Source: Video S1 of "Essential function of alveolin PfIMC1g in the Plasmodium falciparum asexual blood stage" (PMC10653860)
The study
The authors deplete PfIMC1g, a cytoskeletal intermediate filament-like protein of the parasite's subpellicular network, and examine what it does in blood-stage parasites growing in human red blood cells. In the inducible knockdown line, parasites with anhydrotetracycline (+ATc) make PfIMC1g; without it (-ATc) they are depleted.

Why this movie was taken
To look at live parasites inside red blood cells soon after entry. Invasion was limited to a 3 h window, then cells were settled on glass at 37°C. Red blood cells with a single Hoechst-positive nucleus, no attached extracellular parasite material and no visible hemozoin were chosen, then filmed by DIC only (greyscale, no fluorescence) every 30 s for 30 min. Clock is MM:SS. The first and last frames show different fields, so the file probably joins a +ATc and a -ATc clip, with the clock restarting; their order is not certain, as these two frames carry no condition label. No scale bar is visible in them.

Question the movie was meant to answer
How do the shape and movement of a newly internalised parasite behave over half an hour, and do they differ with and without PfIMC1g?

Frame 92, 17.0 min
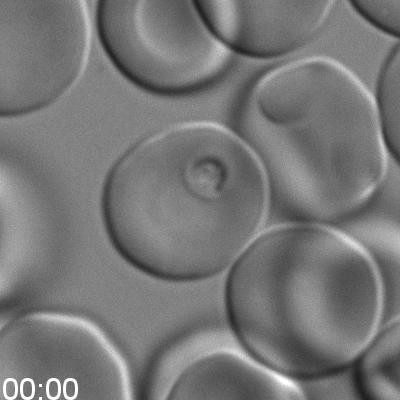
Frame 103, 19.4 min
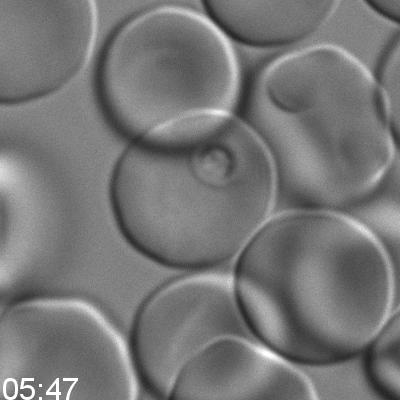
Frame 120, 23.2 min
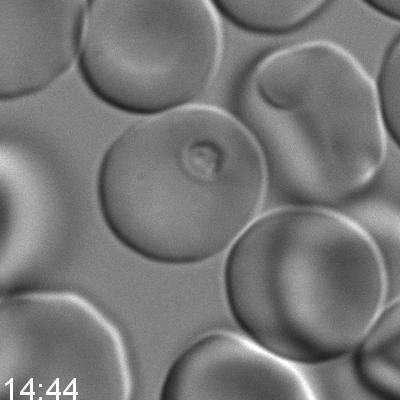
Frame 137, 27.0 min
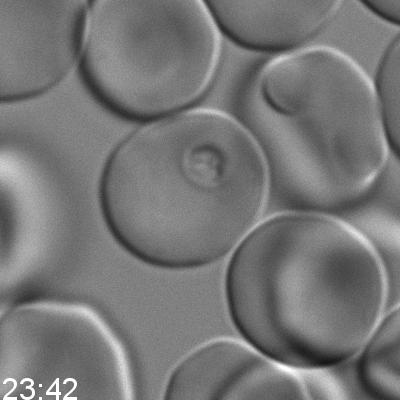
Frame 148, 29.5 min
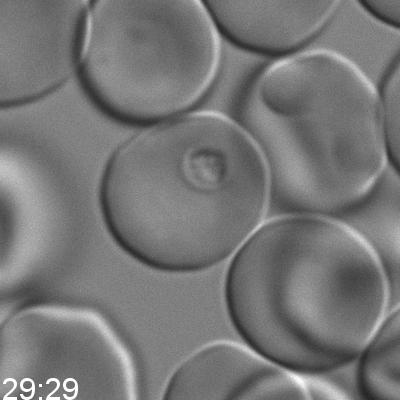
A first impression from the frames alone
Depleted parasite is too still to be floating freely, so it is probably held in place. Seen: the parasite keeps its place relative to the host rim for 29.5 min (the earlier measurement gave a shift of at most about 2% of host width), even while another red cell slides over the host and backs off. Established: a micrometre-sized body free in haemoglobin solution should diffuse by micrometres over half an hour. Inference: stillness is more than a lack of amoeboid drive. The parasite is probably wedged between the host's two membranes or tethered through its vacuole membrane. Failure to spread and being mechanically pinned are then separate explanations, and pinning could itself prevent spreading.

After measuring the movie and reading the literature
Arrested malaria parasite is held, not floating
In the one cell filmed, a rounded malaria parasite lacking the protein PfIMC1g stayed within about a tenth of a micrometre of its place in its red blood cell for half an hour, far too still for a freely floating body, so something is probably holding it, though the film cannot show what.

After entering a red blood cell, a healthy Plasmodium falciparum parasite turns from a round merozoite into a limbed, amoeboid ring. Without PfIMC1g it usually stays round. The first reader noted that the round parasite in this film also stays in place, and argued that it must be held. The tests that would name the holder (depth, fast tracking, swollen hosts, uncoated glass, more cells) cannot be run here.

The observation is right, for 1 of 1 depleted parasite across 57 of 57 frames. Host and parasite travel together over 14 x 23 px, yet the parasite shifts only 1.7 px net against the host, 1.1% of its diameter. It is not perfectly still: it creeps about 1.9 px toward the host centre, partly perhaps from outline or focus drift. A neighbouring cell overlaps the host's edge and touches the parasite's outline in projection in frames 101-104 without shifting it.

That it is restrained is inferred. Under assumed size and viscosity, a free body should move 18-43 px between frames; it moves about 1 px. Drag from two nearby membranes still leaves a gap of about 640-fold or more. Its inner texture also seems not to turn, with 56 of 56 steps within 10 degrees, but the fixed DIC shadow may produce this, and a second choice of centre and a random-turn null weaken it. Death alone would not stop thermal motion.

What holds it is untested. The dish was coated with concanavalin A, the host is flat, and its estimated thickness is near the parasite's diameter, so a wedge is plausible and would be partly a product of the preparation. Smooth squeezing, however, would still allow more diffusion than seen, so binding, friction or a fixed pocket is needed. Attachment of the vacuole to host membrane is slightly favoured, although the authors report no residual tethering and show clear space around depleted parasites in Fig 6, in other, fixed cells.

The claim that pinning prevents spreading is poorly supported. Elsewhere, wild-type parasites move their limbs while their position hardly changes, and +ATc parasites become amoeboid in this assay.

Fig 5E shows the stillness in stills but the paper does not measure it; Figs S4 and S5 give no positions. The nearest result is on PV6-lacking parasites, round, arrested and peripheral, with attachment left open. New here is one more case, with numbers.

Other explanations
1. Wedged in a flattened host with friction or a fixed pocket (about 40%). FOR: the dish was coated with concanavalin A; host flat with no dimple; parasite outline 38-44 px (1.8-2.2 um) against an estimated mean host thickness of 1.8-2.0 um, using an assumed 90 fL and scale. AGAINST: no z data; no clear bulge resolved; smooth wedging alone fails the drag estimate; the overlapping cell loads the edge only. 
2. Free but slowed by gelled or unusually viscous cytosol (about 10%). AGAINST: hundreds- to thousands-fold extra slowing is needed; the host is not visibly lysed. 
3. Parasite outside, stuck to the red cell or glass (about 3%). AGAINST: cells with attached extracellular material were excluded. Co-movement of host and parasite does not exclude it, since stage drift would do the same. 
4. Thermal motion missed by 30 s sampling (under 2%). AGAINST: slow sampling does not hide diffusion; positions would scatter across the host. 
5. Tracking artefact (under 1%). AGAINST: independent fits and offset recovery. 
6. Simply dead: compatible, and the authors' view, but death stops limb movement, not Brownian motion.

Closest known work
PMC12116788 (opened; EMBO Rep 2025) is nearest. PV6-lacking P. falciparum are also spherical and arrested after invasion, move only slightly, seemingly stay at the periphery, 'leaving open the possibility that ... the PVM remains attached to the erythrocyte plasma membrane'; wild-type position also did not change appreciably. Same: round arrest, kept position, attachment suggested. Differs: other gene; no tracking against a diffusion expectation and no wedging in the passages read. LEFT AS NEW: one PfIMC1g-depleted parasite, a number for its stillness, and drag estimates; no new mechanism. 
PMC8206130 (opened): light-sheet of invasion; asks how the vacuole detaches from the host membrane. 
PMC11189555 (opened): PfSTART1 inhibitors leave parasites spherical with an unexpanded vacuole; position not addressed in passages read. 
PMC7723409 (opened): SUB2 loss impairs sealing and arrests parasites; no position data in passages read. 
PMC11937545 (opened): long 3D DIC; healthy dynamic parasites later settle. 
Ten searches gave nothing closer. Grüring et al 2011, cited by PMC12116788, was not opened.

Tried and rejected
First tracking script gave no output and was replaced. Host rim patches as internal controls slide along the rim (MSD 4-9 px2), too noisy. Neighbour fold against its body: tracking failed at times (minimum correlation 0.52); parasite against the fold shows 11.8 px2 at lag 48, larger than against its own host, probably because the two cells shift relative to each other. Texture centroid for the -ATc parasite reaches 35.9 px2 at lag 48, against my reading at face value; probably the overlapping cell entering the patch, so template tracking is preferred. Strong claim that orientation is held: narrowed to 'consistent', after the random-turn null and second centre. Wedging as the favoured cause: lowered after the drag estimate. 'Slides over the host': narrowed, it overlaps the edge only.

